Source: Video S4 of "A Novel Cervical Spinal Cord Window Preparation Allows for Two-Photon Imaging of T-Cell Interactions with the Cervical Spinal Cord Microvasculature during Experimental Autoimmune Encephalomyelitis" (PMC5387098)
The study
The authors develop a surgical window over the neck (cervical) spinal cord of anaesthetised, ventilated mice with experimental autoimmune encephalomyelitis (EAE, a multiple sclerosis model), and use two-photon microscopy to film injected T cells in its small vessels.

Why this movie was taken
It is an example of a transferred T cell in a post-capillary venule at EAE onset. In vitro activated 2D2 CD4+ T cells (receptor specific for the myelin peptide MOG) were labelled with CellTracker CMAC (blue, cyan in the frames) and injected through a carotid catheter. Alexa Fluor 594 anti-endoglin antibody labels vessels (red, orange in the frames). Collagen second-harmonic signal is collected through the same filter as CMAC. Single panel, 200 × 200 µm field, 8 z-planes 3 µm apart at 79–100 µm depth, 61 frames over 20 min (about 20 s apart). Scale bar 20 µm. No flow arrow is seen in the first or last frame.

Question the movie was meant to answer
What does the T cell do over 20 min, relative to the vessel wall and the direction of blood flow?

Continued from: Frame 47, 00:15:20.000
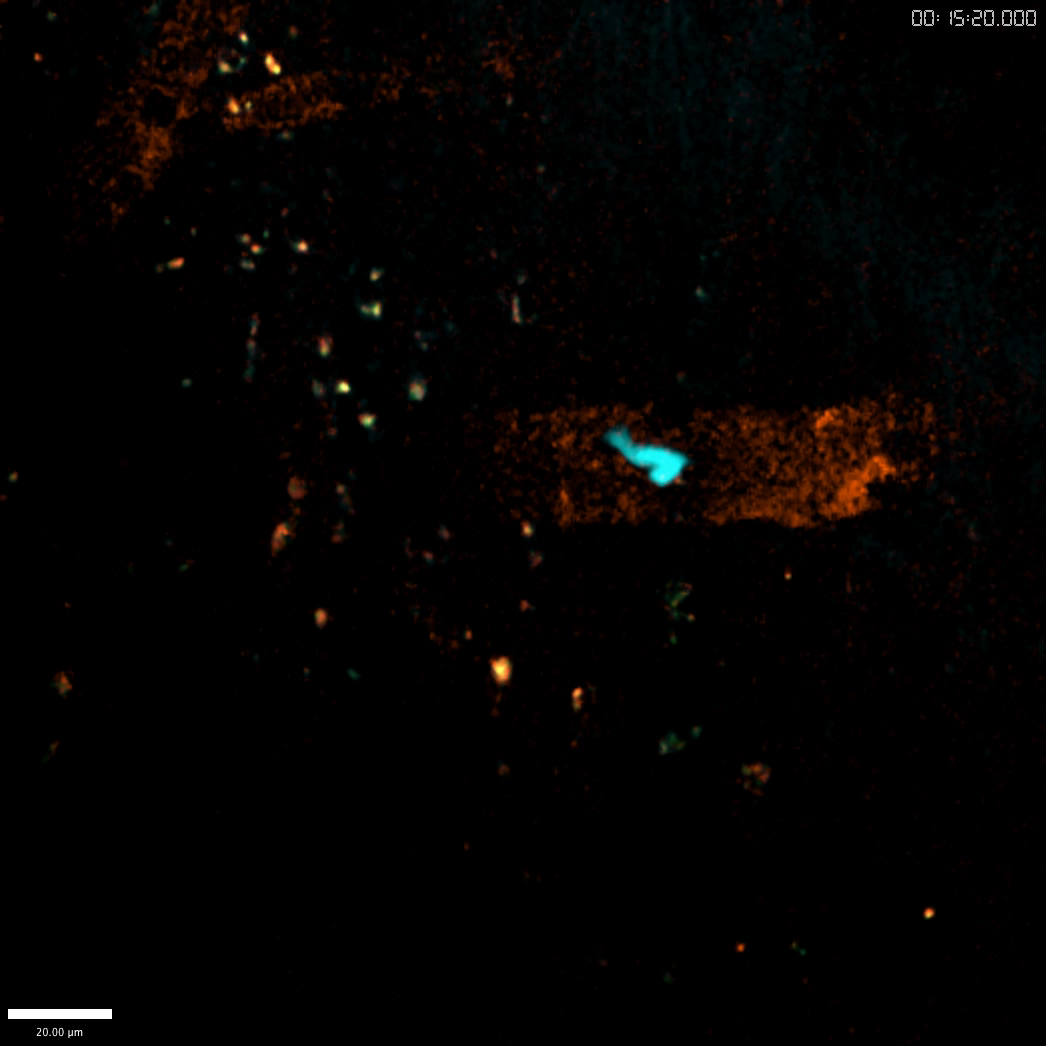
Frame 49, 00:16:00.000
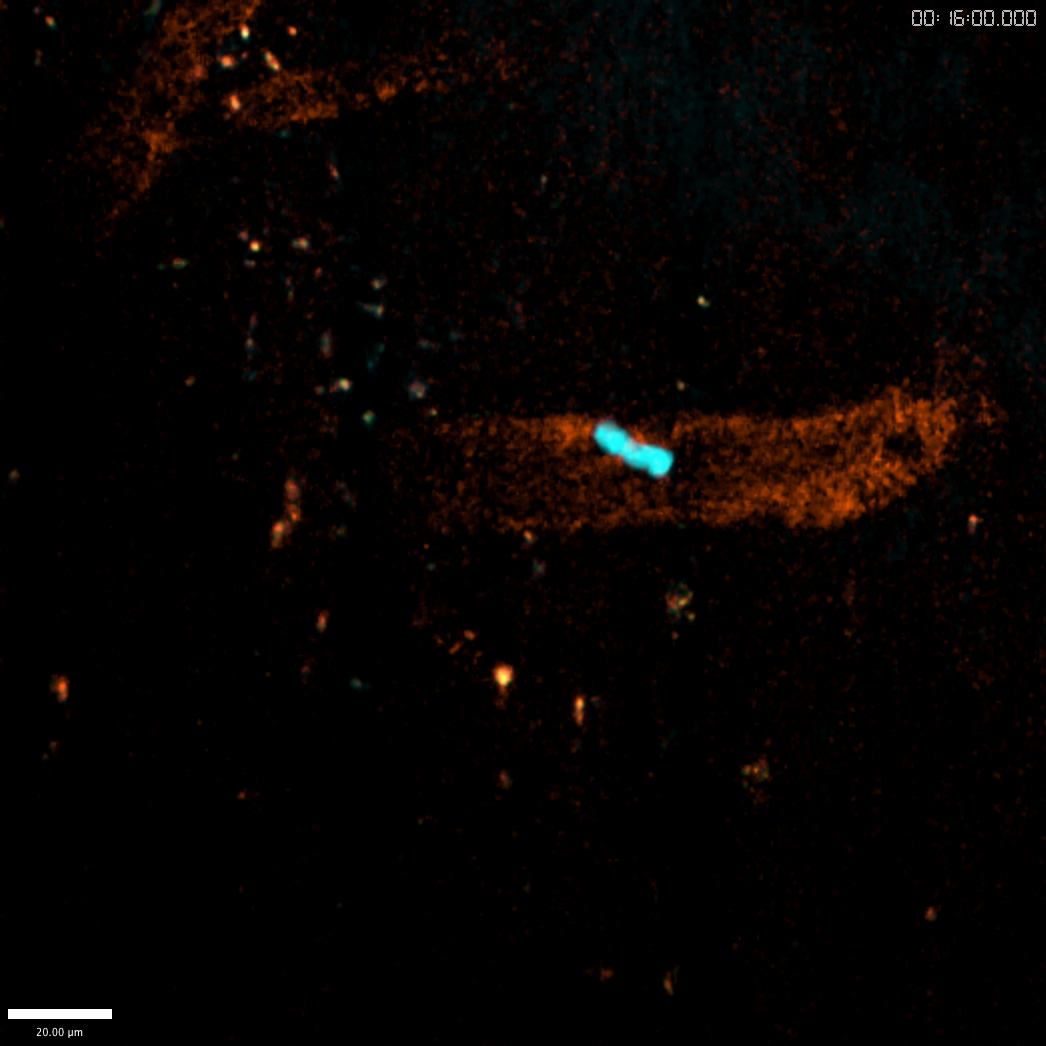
The T cell turns extension into travel: its whole body now follows the new front, so the second reversal is becoming real crawling back in the first direction. The rear, which barely moved before, advances about 3 µm in 40 s, roughly 4–5 µm/min. The front gains a similar distance, so the cell keeps its length. The stubby hook shortens by 15:40 and is absorbed into a blunt rear lobe by 16:00.

The thin, dim arm thickens and brightens into a broad front lobe. Probably myosin-driven contraction and adhesion release at the back push cytoplasm into the actin-rich front, although a change in imaged depth may add to the brightening.

The front now lies about 1 µm from the wall opposite the one first crawled, so the cell has moved around the vessel's surface as well as along it. A slight waist separates its two lobes; this could suggest squeezing through endothelium, but ordinary crawling polarity produces it too. The cell stays within the endoglin outline, with no detachment or crossing shown.

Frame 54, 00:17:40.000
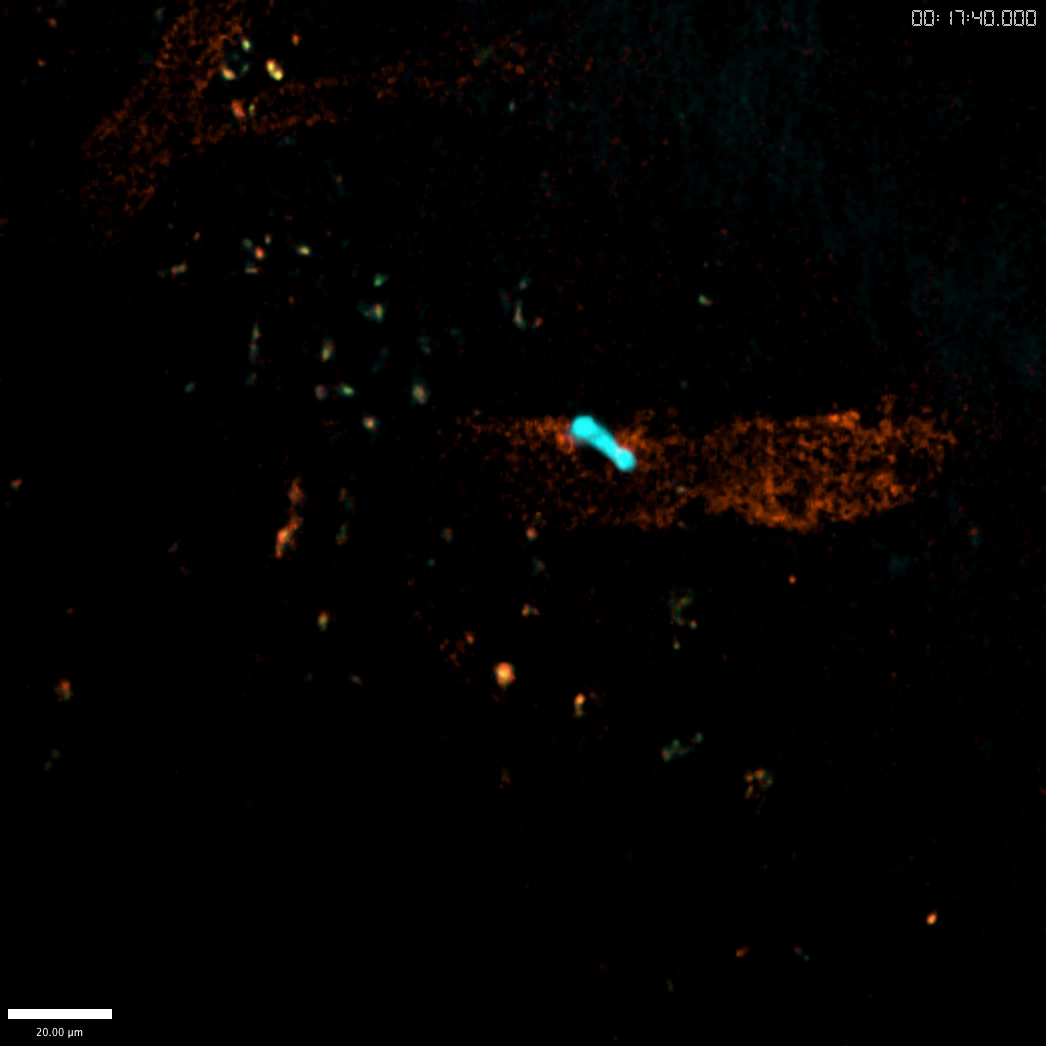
The T cell sustains its second reversal for about a minute, then its front stops at the wall opposite the one it first crawled, while its rear keeps closing up. Until 17:00 both ends advance about 4 µm, roughly 4 µm/min, and the cell is a smooth rod with a tapered front. The waist seen at 16:00 evens out, so it was probably not a fixed pore being squeezed through.

From 17:00 the front gains almost nothing, whereas the rear advances another 3 µm. The cell shortens along the vessel from about 15 to 12 µm, its front swells into a blunt head at the wall, and its rear narrows to a small knob, probably a uropod. Myosin-driven contraction is probably pushing cytoplasm into a front whose protrusion has slowed.

A swollen head at the wall with a narrow tail could also be an early crossing attempt, but the head does not clearly pass the endoglin outline. Earlier stalls like this led to sideways probing instead.

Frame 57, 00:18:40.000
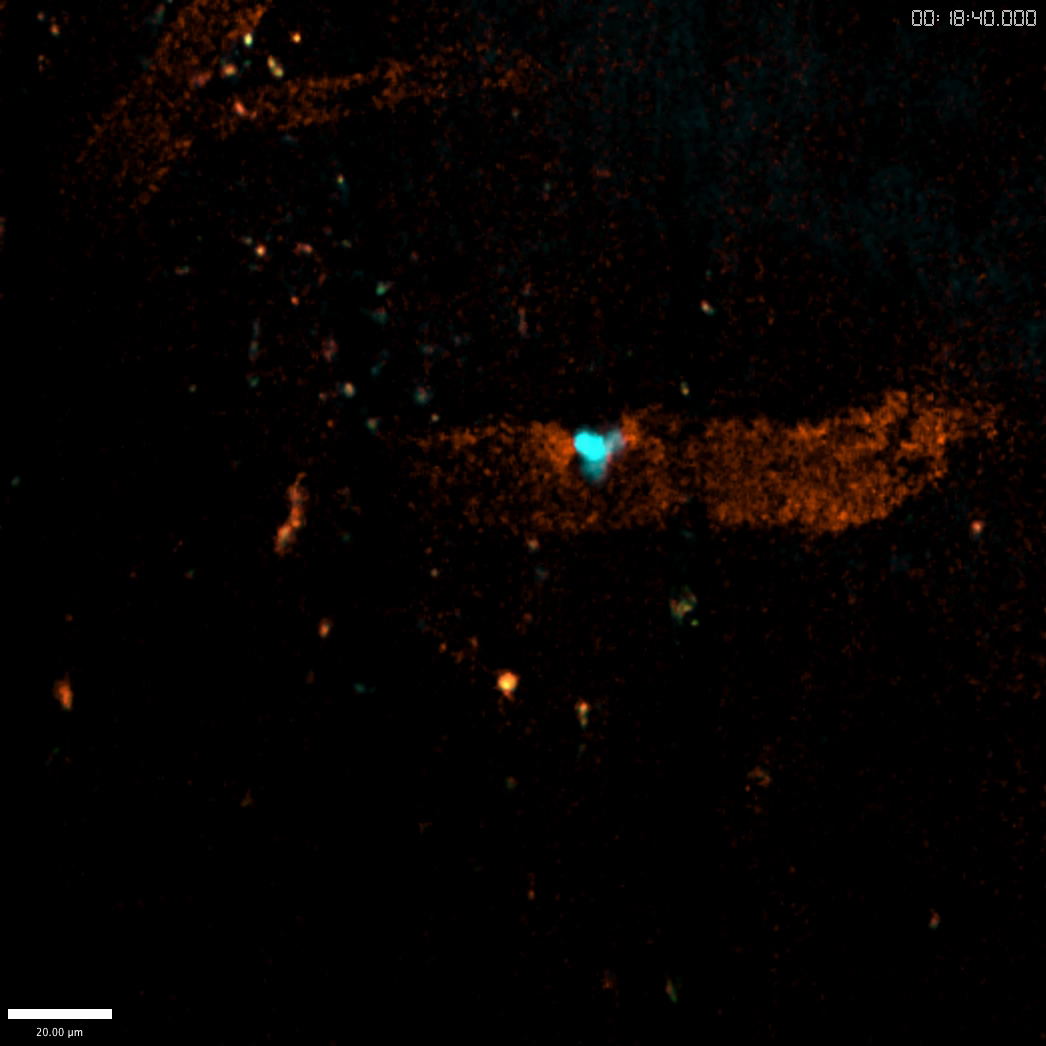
The T cell halts its second reversal, gathers into a compact body and begins probing across the vessel, repeating the stall-and-probe pattern of its earlier pauses. The front gains nothing along the wall, while the rear knob draws in by 18:20, shortening the cell along the vessel from about 12 to 9 µm. Contraction and adhesion release at the back have probably continued without matching protrusion in front.

A dim lobe appears under the head by 18:00 and extends to about 10 µm from the cell's wall side, near mid-vessel, by 18:40. A second dim prong remains where the rear was, so polarity is weakening. Actin assembly probably now favours the sideways lobe, although imaged depth shifts too and may dim these arms.

The head also eases 1–2 µm away from the wall, weakening the crossing attempt considered at 17:40. A dim arm could pass through the wall above or below, which projection would hide, but no crossing or detachment is shown.

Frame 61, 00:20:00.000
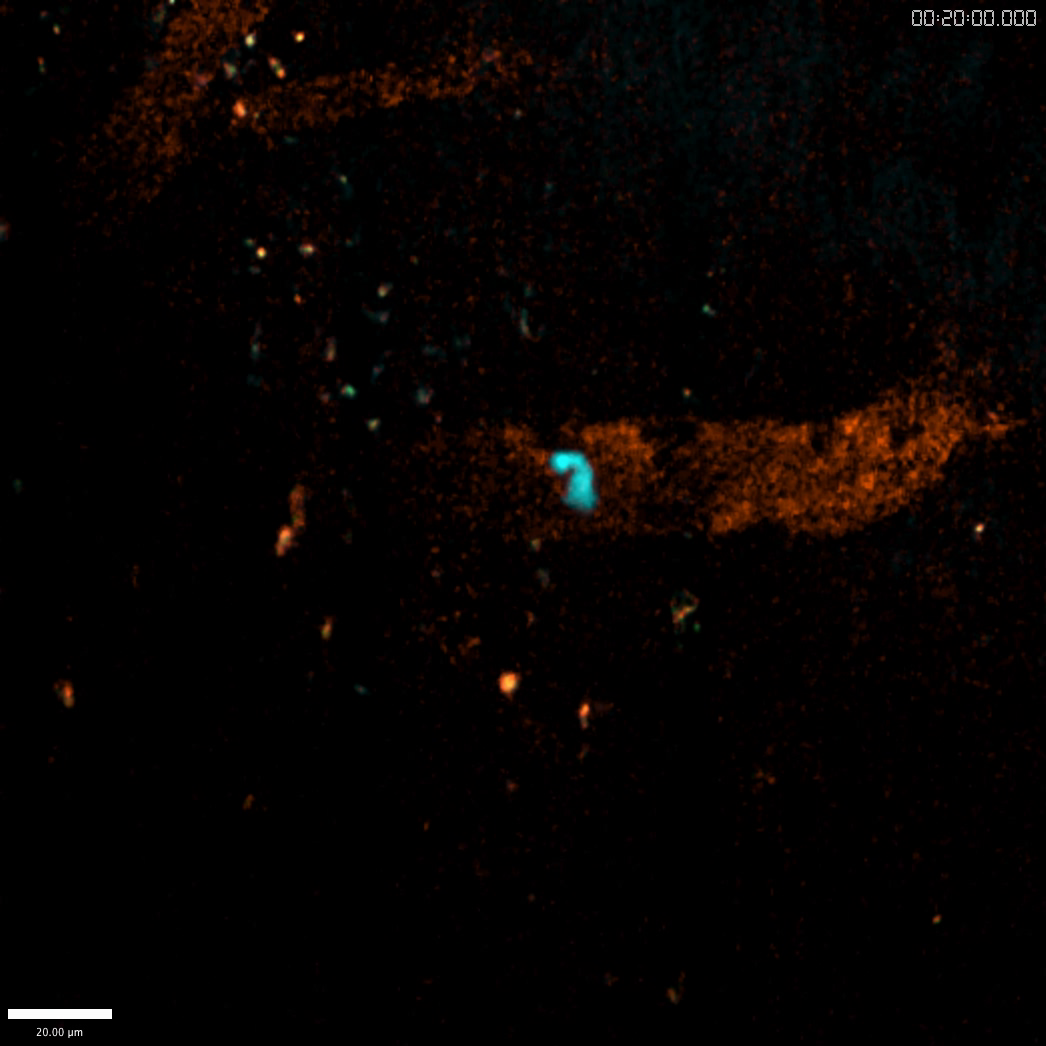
The T cell leaves the wall where it stalled, shifting across the vessel and also onward in its first crawling direction, so the sideways probe of 18:40 becomes real movement. The dim lobe thickens and brightens by 19:00, then lengthens until its tip has gained about 5 µm across the vessel, ending about 5 µm from the wall first crawled. The cell's other side follows by about 4 µm, further weakening the crossing attempt considered at 17:40.

The rear prong is gone by 19:20, while a new prong grows 4–5 µm in the first crawling direction by 19:40, leaving a hook. The rear draws up about 5–6 µm, so the whole cell travels about 4 µm along the vessel, roughly 3 µm/min. It therefore resumes its interrupted course while drifting around the wall, then hardly advances in the last 20 s. Actin assembly is probably divided between the two arms, while contraction clears the old rear, so the next front is undecided.

Over 20 min this movie shows persistent attachment, crawling both ways with two reversals, and repeated probing, without visible detachment or crossing. This suggests a search for an exit site, but projection cannot settle which side of the endothelium the cell occupies. Without a flow marker, neither direction can be called upstream.

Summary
Activated CD4+ T cells leave blood through inflamed venules. In other work, α4-integrin–VCAM-1 and LFA-1–ICAM-1 bonds arrest them, and they then crawl on ICAM-1 and ICAM-2 in search of rare exit sites [PMC8121105], probably by actin protrusion and myosin contraction. Here the 2D2 T cell is already attached along one side of the endoglin-labelled venule at 00:00. It crawls at about 9 µm/min until 01:20, slows by 02:00, and shortens into a crescent by 04:40. Competing prongs follow (05:40), and by 07:20 it has reversed, creeping back at about 2–4 µm/min with pauses and one brisk step until about 10:40. It then stalls and forks (11:40), loses polarity (12:40), and leaves the side wall outline by 14:00. A new front extends by 15:20, the body follows by 16:00, and it crawls in the first direction at about 4 µm/min until 17:00. It stalls near the opposite wall, then by 20:00 shifts across the vessel and about 4 µm further along it. Protrusion usually precedes rear retraction, probably reflecting alternating actin and myosin activity. Attachment persists throughout. Separately, a CMAC-positive body about 3 µm wide, probably a cell fragment, lodges in a neighbouring vessel's branch from 07:00 to 11:00 and then disappears.

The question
The movie answers this partly. Relative to the wall, the answer is fairly clear: the T cell remains associated with the vessel for 20 min, crawling, reversing twice (05:00–07:20 and 12:40–16:00), and probing sideways, without visible detachment or crossing. Its positions at 00:00, 05:00, 09:20, 15:20 and 20:00 show the back-and-forth path within the endoglin outline. Relative to flow, it does not answer: no flow arrow or tracer is visible, so neither direction can be called upstream. The small body's sudden arrival and loss suggest that its branch is perfused, but show no direction. If flow kept one direction, the cell moved both with and against it. The projection also cannot prove a luminal position, or exclude crossing above or below the lumen.

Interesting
1. The T cell forks or forms a crescent before both reversals. Competing fronts may let it sample endothelium before choosing a path. The sequence is clear, but two events in one cell leave the cause uncertain. Imaging actin and myosin reporters, with Rac or Arp2/3 inhibition, could test it.

2. Despite continual movement, the T cell stays within a stretch of roughly 40 µm, its centre ending only about 26 µm from its start. In the same paper's Video S5, described as crawling against flow, a CMAC-labelled T cell travels nearly 100 µm in 20 min, so confinement is not a rule for these cells. Local ICAM-1, chemokine or antigen cues could retain this one; chance reversals could too. Tracking many cells, staining the same segment, and comparing T cells of irrelevant specificity would help.

3. The T cell crawls fastest at the start and never sustains that speed again, even when it resumes its first direction; only one 20 s step near 10:40 comes close. Stronger adhesion, integrin signalling or local flow could slow it. On cultured non-brain endothelium, CD4+ T cells crawl upstream at first, then more randomly [PMC6527389]; whether this cell did the same is unknown without a flow marker. The slowing is fairly certain, although movement in depth is hidden. Three-dimensional tracking with a plasma tracer, before and after LFA-1 blockade, could distinguish these.

